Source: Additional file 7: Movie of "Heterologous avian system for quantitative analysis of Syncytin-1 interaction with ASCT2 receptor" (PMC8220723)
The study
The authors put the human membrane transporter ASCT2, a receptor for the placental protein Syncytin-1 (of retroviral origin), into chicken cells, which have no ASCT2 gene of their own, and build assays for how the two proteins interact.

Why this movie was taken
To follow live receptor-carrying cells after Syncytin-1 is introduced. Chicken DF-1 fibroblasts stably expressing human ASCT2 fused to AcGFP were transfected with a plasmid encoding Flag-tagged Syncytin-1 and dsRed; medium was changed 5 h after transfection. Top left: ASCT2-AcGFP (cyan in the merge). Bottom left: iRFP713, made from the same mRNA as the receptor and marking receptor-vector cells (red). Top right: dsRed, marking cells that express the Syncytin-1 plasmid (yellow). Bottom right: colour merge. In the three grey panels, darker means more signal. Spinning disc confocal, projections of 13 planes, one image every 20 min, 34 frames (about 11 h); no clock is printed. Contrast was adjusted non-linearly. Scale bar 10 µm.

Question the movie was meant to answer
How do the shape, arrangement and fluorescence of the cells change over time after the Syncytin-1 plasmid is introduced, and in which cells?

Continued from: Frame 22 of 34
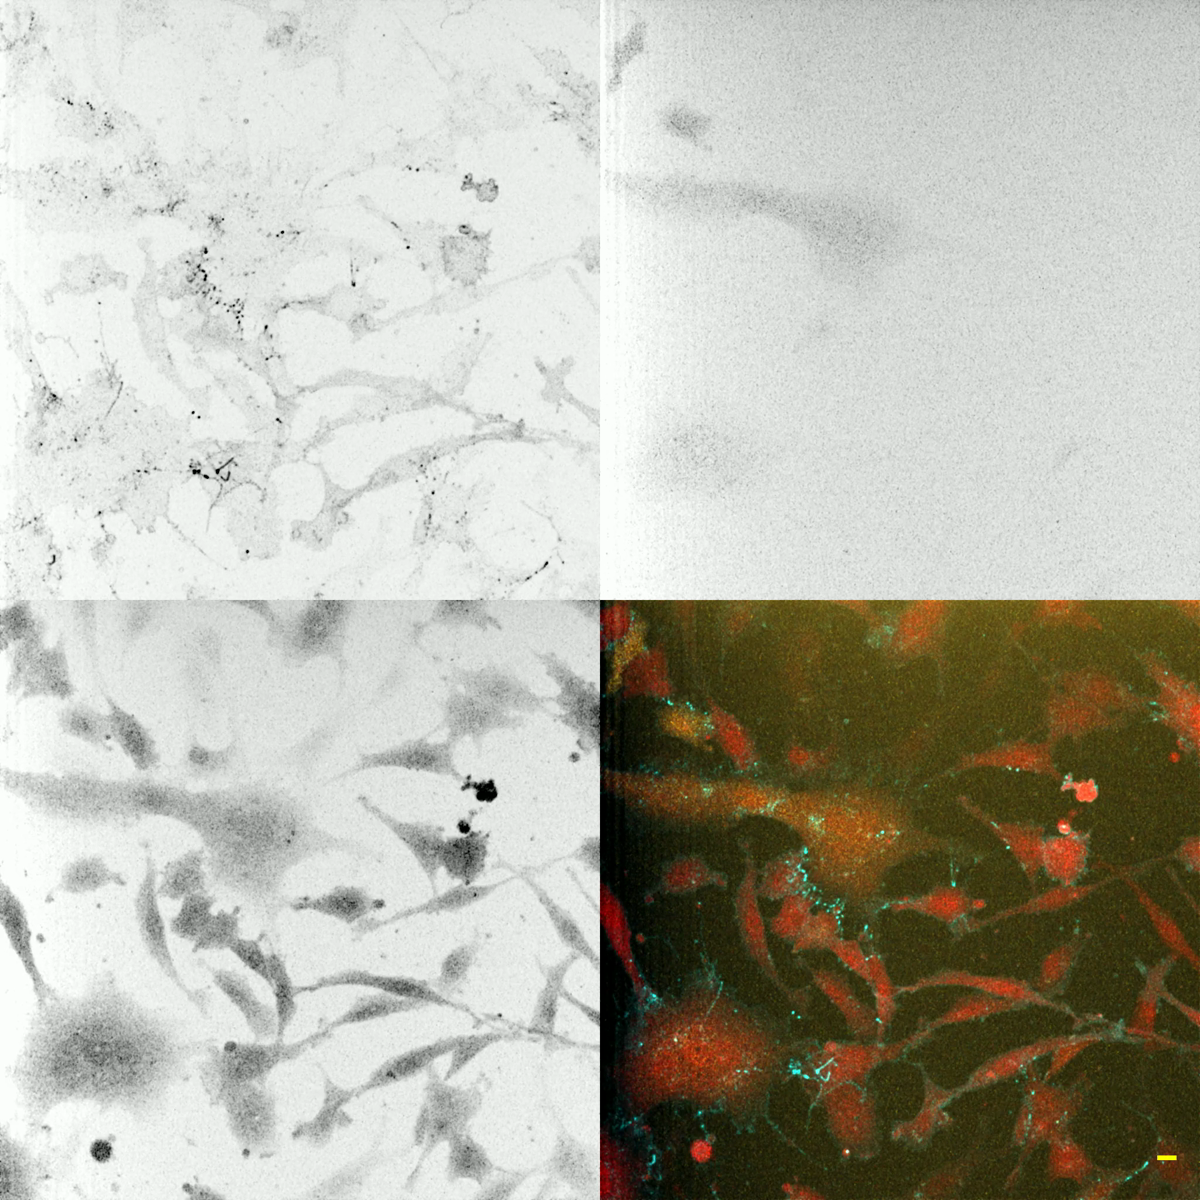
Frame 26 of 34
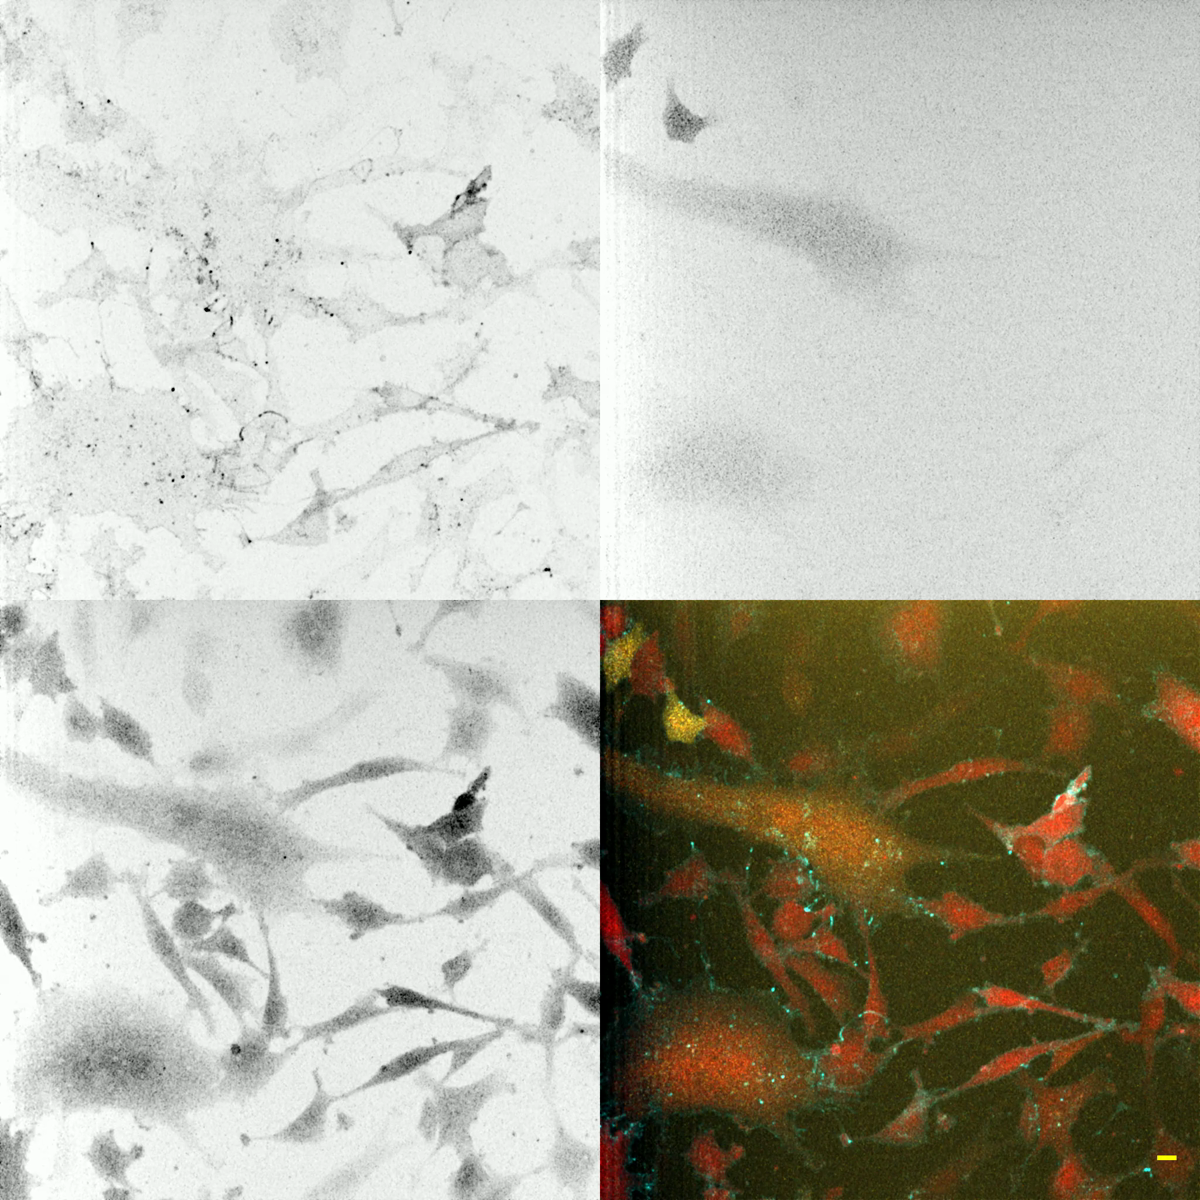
The second syncytium has probably absorbed another neighbour. ASCT2 clusters gathered at that contact by frame 22. Faint dsRed then shows in the lower of the two cells there, and within about 20 min a continuous arm carries dsRed and iRFP713 out to it. The arm then draws back into a wider body. Small ASCT2 puncta stay scattered over this body, perhaps receptor redistributed or internalised after earlier fusions, while thread-like clusters persist around the adjoining cell, which still looks separate. DsRed in the body keeps rising although each fusion should dilute it, so its plasmid is probably still being expressed.

The main syncytium takes in the cell below that had just shown dsRed: that cell's iRFP713-filled outline disappears within 20 min as the syncytium spreads a dsRed-containing lobe into its place. The syncytium then stretches and extends a thin process. Its ASCT2 row persists against the remaining cells below, which stay dsRed-negative, as does a dense spindle beside its lower margin with puncta along its contact, so engagement can last an hour or more without fusion.

The small dsRed cell and another near it brighten steadily but remain individual, consistent with ongoing plasmid expression.

Two dense cells respread, the spindle that had rounded beneath the second syncytium and the stellate cell that had blebbed, arguing against death of either. The stellate cell leaves a large spread body and a small dense one, so whether it divided is unclear.

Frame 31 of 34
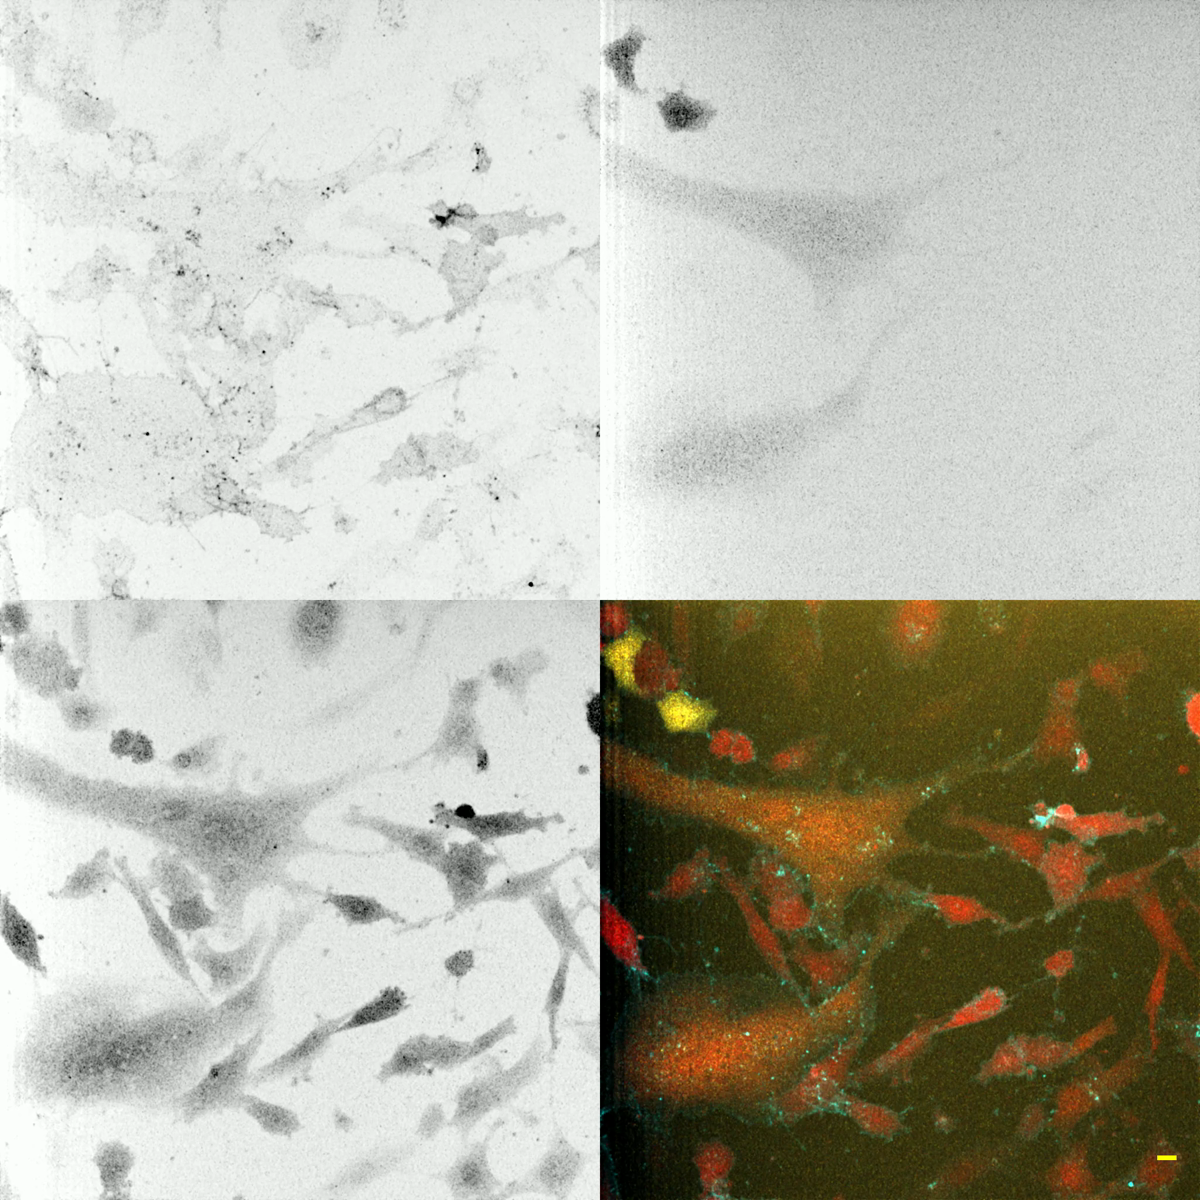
The two fusion centres have probably become linked through a cell that touched both. Within about 40 min of frame 26, dsRed fills the thin iRFP713 spindle below the main syncytium. A dsRed-containing strand then runs along it to the second syncytium, and the lower part is drawn into a broad arm. Whether cytoplasm crosses the whole way is unproven: the strand is faint, and dsRed in the second syncytium rises at about the same pace as before the link, as its own expression would produce.

The main syncytium takes in two more cells. The elongated cell on its upper side gains dsRed within 20 min, its iRFP713 drops to the shared level and the join widens; few ASCT2 clusters were visible at this contact beforehand. In the following 20 min a small dense cell below, ringed by thread-like ASCT2 clusters, loses its concentrated iRFP713 and is replaced by a dsRed-filled leg of the syncytium. The row of clusters had faced these lower cells for over two hours, so engagement without fusion was, here, a delay. Other cells below, and the dense spindle beside the lower margin, remain separate.

The small dsRed cells keep brightening unfused, so plasmid expression alone does not ensure fusion. Nearby, one dsRed-negative cell rounds into two bodies, and two spindles round, bleb and respread, consistent with continuing division.

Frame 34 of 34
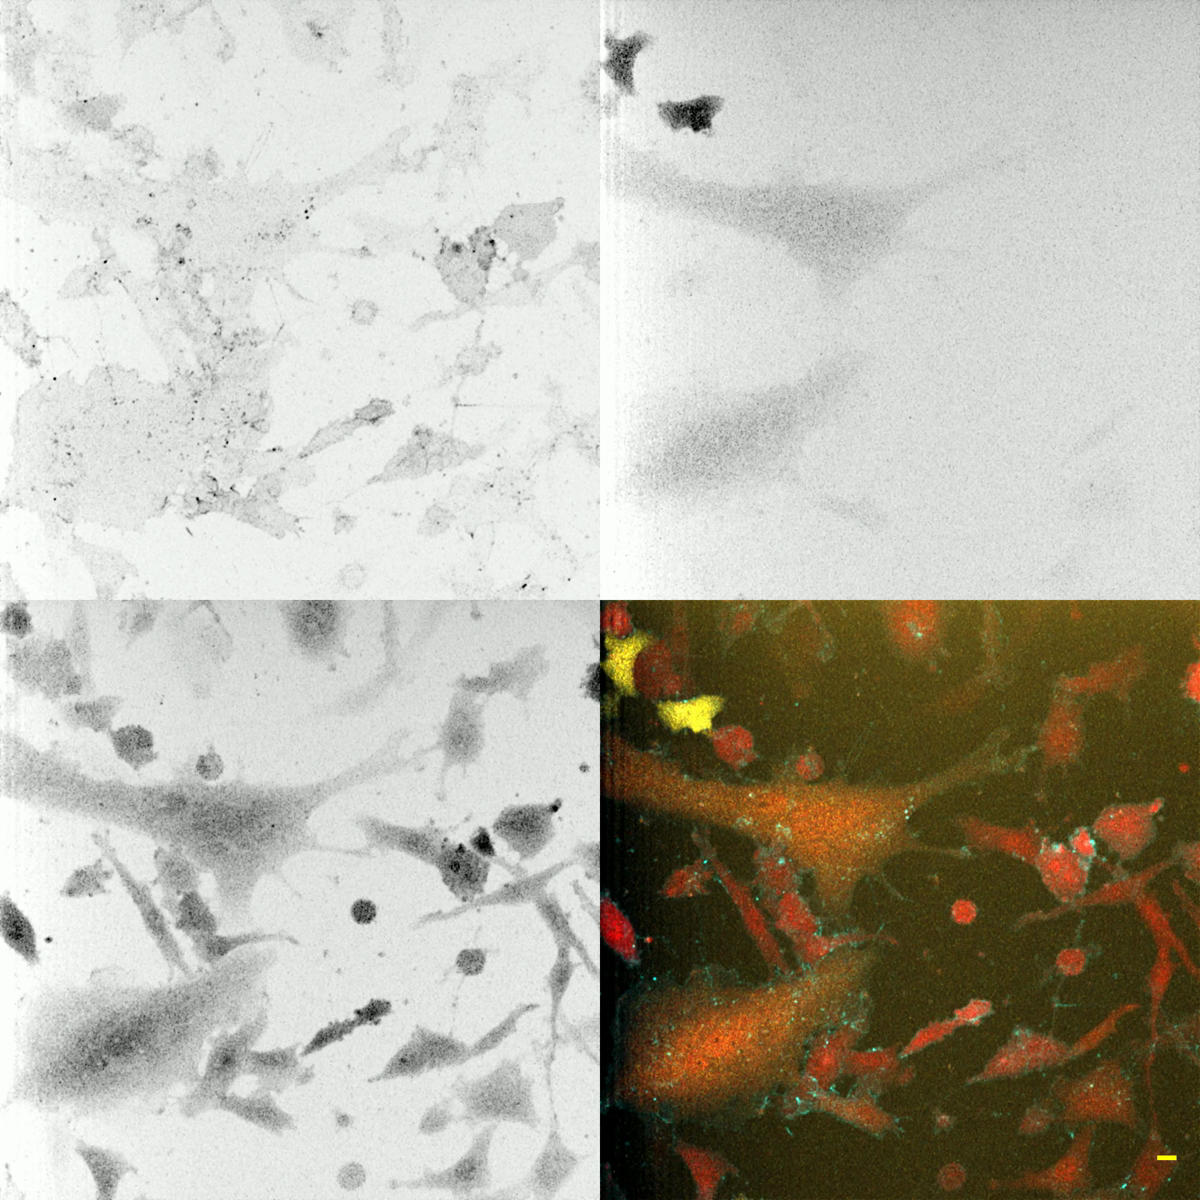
The two syncytia are not merging into one: the strand between them is drawn into the second syncytium's broad arm, and a visible gap opens between the two bodies. The bridging cell has probably just joined the second syncytium. DsRed there keeps climbing at its earlier pace and now looks at least as strong as in the main syncytium, so its own expression explains the signal better than brief mixing does, although neither is excluded. The main syncytium pulls in its lower point and keeps evenly mixed dsRed and iRFP713.

Faint dsRed appears in the last frame in the cell beneath the second syncytium, where ASCT2 clusters had persisted; fusion may be starting there. Cells packed between the syncytia keep puncta but no clear dsRed. A detached cell below the main syncytium's long arm has gained very faint dsRed gradually, without a bridge, which suggests late plasmid expression.

A dsRed-negative, dense cell body with intense ASCT2 shrinks against its neighbour. Membrane collapse could concentrate receptor there, so bright ASCT2 alone does not prove Syncytin-1 contact.

The two bright dsRed cells remain unfused. The dense spindle beside the main syncytium, whose contact was lined with ASCT2, lets go and rounds up, probably for mitosis. The two-bodied cell near the dsRed cells spreads as one patch, but an ASCT2-lined seam still divides it 20 min before the end, so overlapping daughters are likelier than a failed division.

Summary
ASCT2 gives chicken DF-1 fibroblasts a docking site for Syncytin-1, a retroviral-type envelope protein known to fuse membranes after binding it. At the start (0 h), separate spindle cells already touch, and dsRed is barely detectable in two cells, each with ASCT2 puncta. By 1 h 40 min, ASCT2 clusters line the margin of the brighter one. By 3 h 20 min, its dsRed has entered a neighbour across a broad bridge and begun to enter a long iRFP713-positive cell; the second source empties its dsRed into a large iRFP713 cell and gains iRFP713 in return. By 4 h 20 min, dsRed and iRFP713 are mixed in both bodies, strong evidence for shared cytoplasm. Between about 5 h 20 min and 6 h, the main syncytium absorbs about three neighbours and the second about two; further single cells join at about 7 h to 7 h 40 min and at 9 h to 9 h 20 min. Between fusions, both bodies draw in arms and round or stretch, probably through cytoskeletal contraction. At 11 h, two large, smooth syncytia remain separate after a brief link through a bridging cell, still touching receptor-clustered cells, while cells elsewhere round up and respread, some probably dividing. Times count from the first frame, not transfection.

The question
Partly answered. Cells touching a Syncytin-1 source lose their spindle outlines and merge into broad bodies with pooled dsRed and iRFP713, while ASCT2 gathers at contacts, then scatters as puncta. Frames 10–14 show both centres starting; frames 16–19, 22–24 and 27–29 show recruitment, usually complete within one or two 20 min steps. Most cells away from the sources stay individual and dsRed-negative, and two bright dsRed cells remain unfused through frame 34. Nuclei and Syncytin-1 are unlabelled, no receptor-free control is shown, and non-linear contrast prevents true quantification, so the movie supports receptor-dependent fusion without proving it. In other cells lacking ASCT1 and ASCT2, restoring ASCT2 is required for Syncytin-1 binding and fusion (PMC11536146).

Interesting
1. ASCT2 clusters usually precede fusion, but by variable times. Along one row of clusters, a cell gained dsRed about 20 to 40 min after the row formed, another fused more than two hours later, and others never fused while watched; one cell fused with few clusters visible. Clustering may be a capture step, with a later step, such as fusion-subunit activation or cortical resistance, setting the delay. I am fairly sure of the sequence, unsure of the cause. Image labelled Syncytin-1 with ASCT2, comparing binding-defective and fusion-defective mutants.

2. The two brightest dsRed cells touch or approach receptor-bearing neighbours yet stay single. Syncytin-1 may be scarce, immature or poorly displayed, or may bind ASCT2 within its own cell. The lack of fusion is clear until the end; the explanation is a guess. Stain surface Syncytin-1, follow the cells longer, and place transfected receptor-free cells beside receptor cells.

3. The second syncytium recruits neighbours while its dsRed is still faint from dilution, then keeps building dsRed until it looks as strong as the main one, and small ASCT2 puncta scatter over it. Little Syncytin-1 may suffice, and bound receptor may be internalised, perhaps limiting later fusion or amino acid uptake. Confidence is moderate for continued expression and redistribution, low for internalisation. Titrate Syncytin-1, track surface-labelled ASCT2 with endosome markers, and measure glutamine uptake.

